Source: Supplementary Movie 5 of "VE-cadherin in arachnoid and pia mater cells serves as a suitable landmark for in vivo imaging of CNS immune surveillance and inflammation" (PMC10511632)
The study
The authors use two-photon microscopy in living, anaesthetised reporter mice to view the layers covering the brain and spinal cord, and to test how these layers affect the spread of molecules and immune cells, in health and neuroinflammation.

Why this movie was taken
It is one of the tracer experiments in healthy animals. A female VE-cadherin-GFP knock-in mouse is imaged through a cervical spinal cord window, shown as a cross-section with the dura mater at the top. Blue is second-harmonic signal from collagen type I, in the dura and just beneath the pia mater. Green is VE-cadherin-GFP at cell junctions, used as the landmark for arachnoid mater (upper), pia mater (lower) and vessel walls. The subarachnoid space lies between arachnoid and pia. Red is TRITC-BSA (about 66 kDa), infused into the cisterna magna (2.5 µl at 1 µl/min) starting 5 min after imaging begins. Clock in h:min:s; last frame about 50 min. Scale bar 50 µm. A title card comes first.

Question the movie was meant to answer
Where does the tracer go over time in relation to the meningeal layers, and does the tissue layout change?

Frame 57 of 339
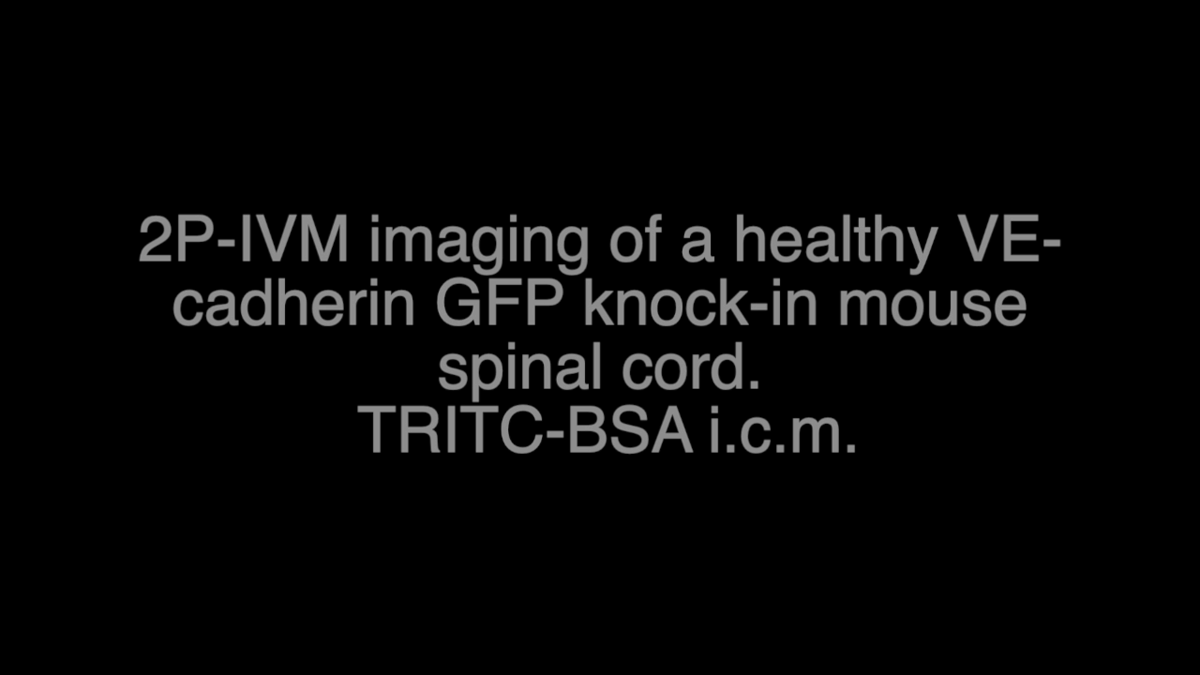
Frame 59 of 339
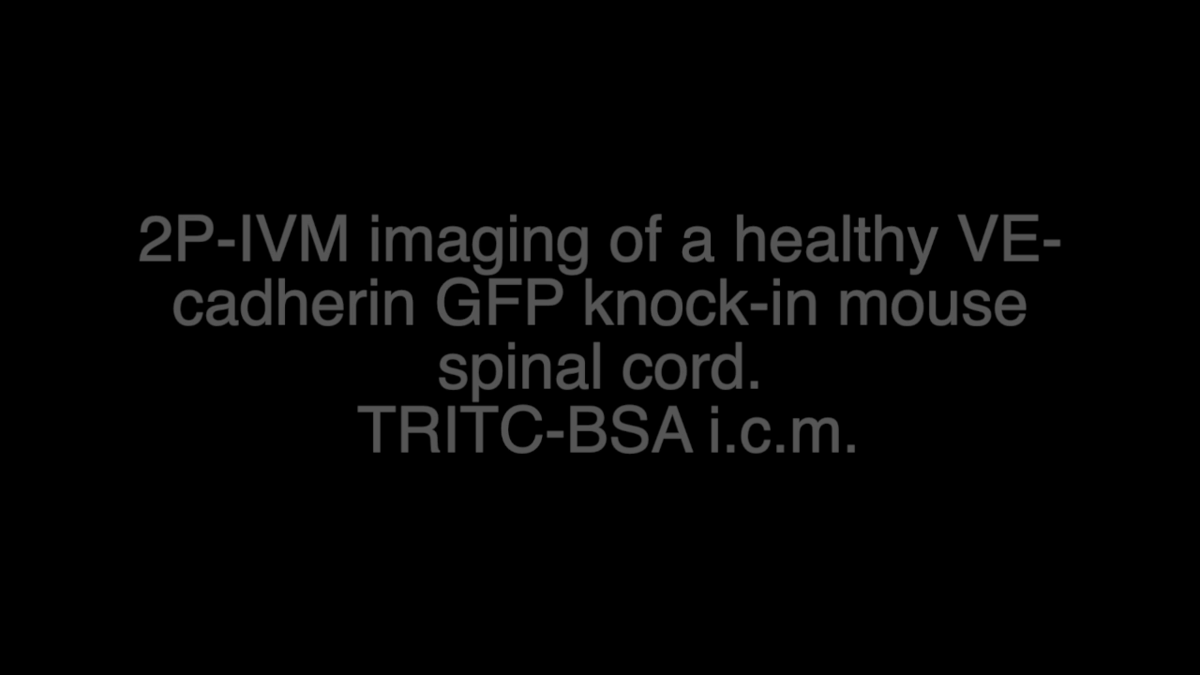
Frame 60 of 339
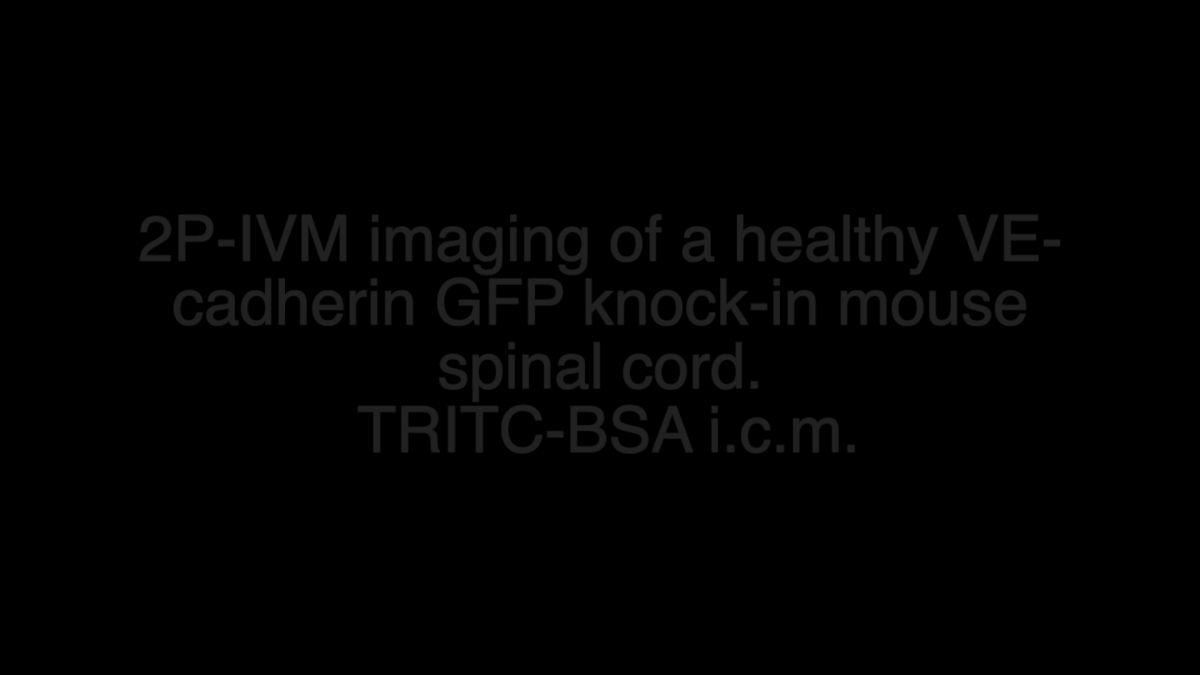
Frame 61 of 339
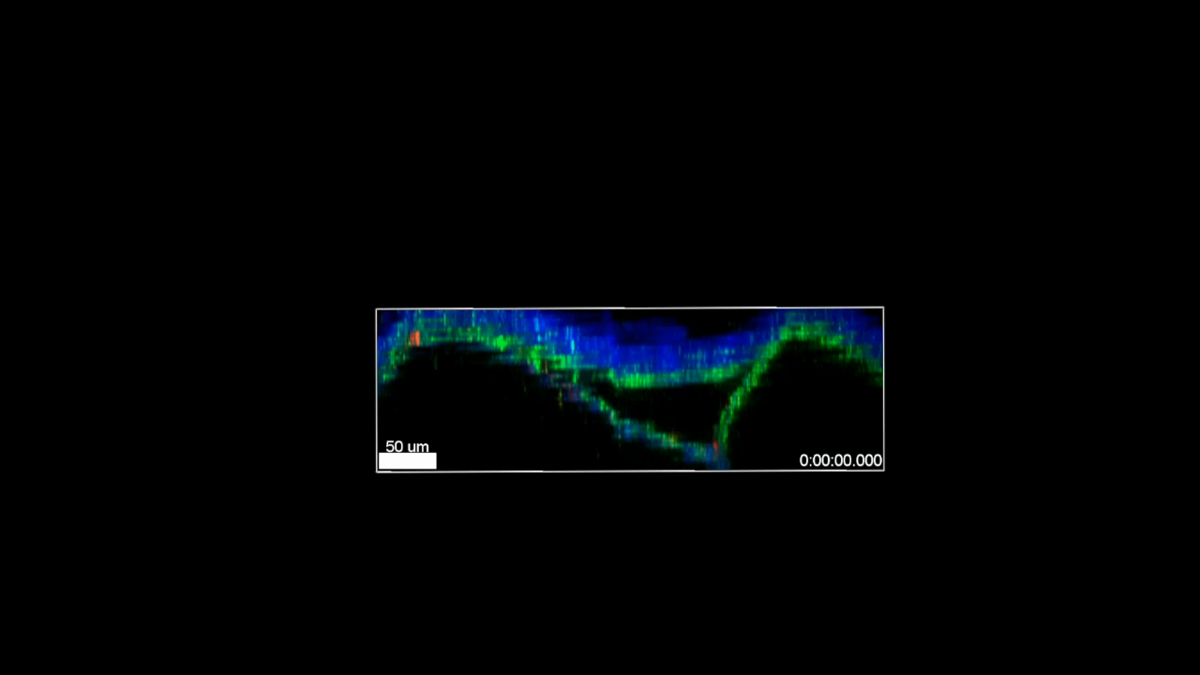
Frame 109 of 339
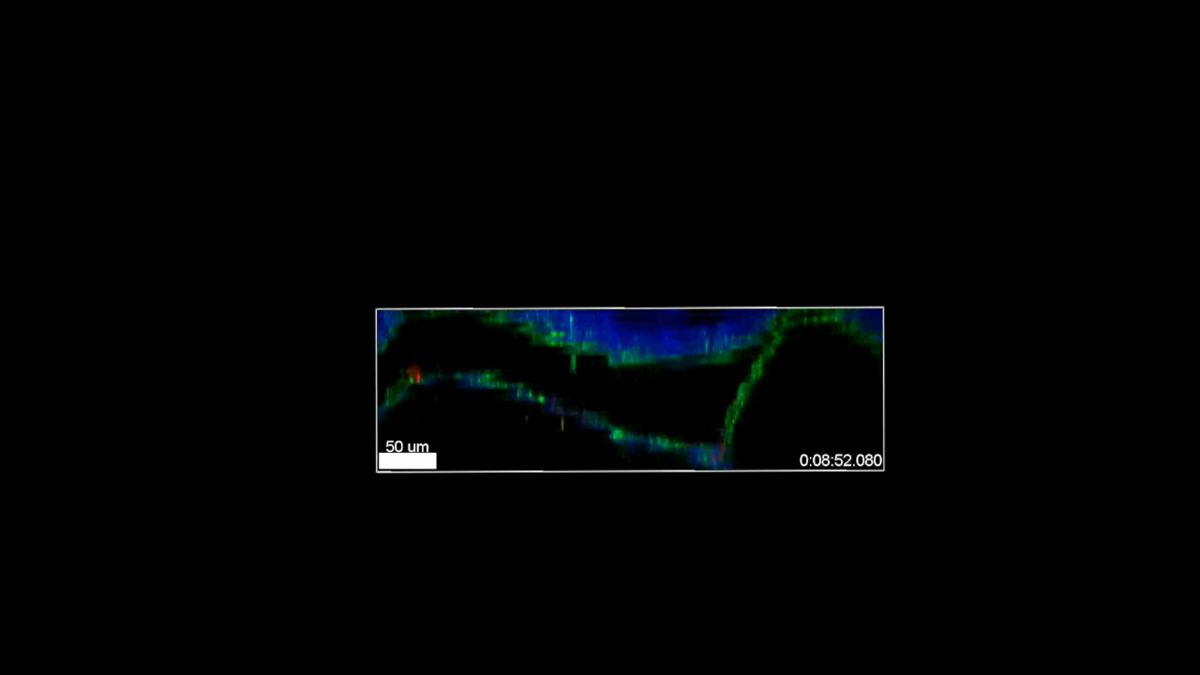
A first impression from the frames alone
The subarachnoid space opens within minutes, before any tracer is visible. Frames: arachnoid and pia lie together at 4:26, part slightly at 5:54, and are about 45 µm apart at 7:23 and nearly 60 µm at 8:52, while the TRITC channel stays dark in the gap. They move in opposite directions, so simple drift does not explain it. Background: the infusion was due to start at about 5 min. Inference: pressure or displaced fluid reaches the cervical cord before the solute does, so the tracer method reshapes the compartment it measures.

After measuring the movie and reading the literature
Infusion opens spinal fluid space before dye arrives
In one healthy mouse, the fluid space around the neck spinal cord sprang open at about the time a small infusion was due at the back of the head, roughly four minutes before the dye was seen there; the authors already report this.

The needed controls are missing: I found no cannula-only time-lapse, no pressure trace and no marked pump start. What follows separates the opening, which is seen, from its cause, which is inferred.

In this one healthy mouse, the arachnoid and pia lie together over the cord's shoulder for the first five time points and then part abruptly. Two detectors agree: 0 µm through 5:54, about 35 µm at 7:23 and about 50 µm at 8:52. The 7:23 value fails at a stricter threshold because the arachnoid is cut off by the top of the imaged volume. The pocket beside the dorsal vein widens from about 30 to nearly 60 µm. Red signal stays at the floor until 10:21 and first shows at 11:49. That floor is a clipped zero, so faint earlier dye is possible.

The walls do not simply move apart. Pocket roof and floor first rise together, diverge in one interval, and later sink together. Whole-field motion is mixed in, but it cannot create a gap.

Displaced fluid from the infusion is the best explanation. The opening falls inside the nominal 5.0–7.5 min infusion, and widening recurs in the one other movie opened, an EAE mouse. That movie does not repeat the order 'space before dye': its dye is not seen in the space during the widening and is already in the dorsal vein when the space widens. One result counts against a simple pressure account. Mouse intracranial pressure falls back within 5 min of a larger injection, yet this gap is still 57 µm at 50 min. Retained fluid or unsticking of the layers might explain that; neither was tested.

The paper already reports the finding. It describes separation 'prior to the arrival of the fluorescent tracers', citing this movie, and Fig. 9 gives 11 paired experiments per condition with mean area up 2.05-fold in healthy and 1.35-fold in EAE mice. Those areas show widening at 20 min, not the order of events. The limitations paragraph gives the same warning about tracer methods. Figs 7 and 8 and Supplementary Fig. 1 add no spinal width trace.

Only the curve over time is left. The healthy gap persists while the single EAE gap returns to its start by about 20 min. With one animal each, and a published EAE mean still raised at 20 min, this is a weak lead.

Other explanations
1. Stage, focus or animal movement. For: real whole-field rise at 4:26–5:54 and fall by 11:49, similar rise in Movie 6. Against: rigid motion cannot change wall separation, and the gap stays open. About 0.03 for the gap; a real contributor to raw wall positions.
2. Recovery from surgical CSF loss, coincident with infusion. For: layers start apposed, acute surgery, gap stays open to 50 min. Against: flat for 5 time points at the shoulder, then sudden. No infusion-free control. About 0.06.
3. Dye present below the display floor. For: gap pixels are clipped to zero. Against: signal then rises from zero evenly in shoulder and pocket. Would weaken 'before tracer', not the opening. About 0.15–0.2.
4. Subdural cleft. For: such clefts widen over time in this paper's brain windows. Against: the dye later fills this gap up to the VE-cadherin-GFP arachnoid line. About 0.02.

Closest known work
Nearest: PMC10511632 (source, opened). Same movie, observation and inference, with areas quantified. Left as new: only the minute-by-minute gap curve.
PMC7979157 (opened): single cisterna magna injection of 10 µl at 2 µl/min raises mouse ICP about 2.5 mmHg, back to baseline within 5 min; simultaneous withdrawal avoids it. Same driver; measures ICP and brain periarterial flow, not spinal width.
PMC10768282 (opened): cisternal injection protocol changes dextran spread; high-volume injection raises ICP about 8 mmHg. Optic nerve.
PMC8822685 (opened): two-photon spinal CSF tracers in rat, cardiorespiratory drivers; no layer separation in the passages read.
PMC11520187 (opened): impaired spinal CSF flow in EAE, cites the source; no infusion widening in the passages read.

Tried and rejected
Drift as the cause of the gap: rejected, though it explains part of raw wall motion. Splices: none seen, frames are held 8 times. Closing of the shoulder at 34–40 min: green/blue detector error, absent in blue alone. Movie 6 left and right strips: unreliable where layers merge or the arachnoid is clipped, so only the middle strip is used, stable across three thresholds during the opening but noisy below about 10 µm. The claim that Movie 6 repeats the 'before tracer' order was dropped.

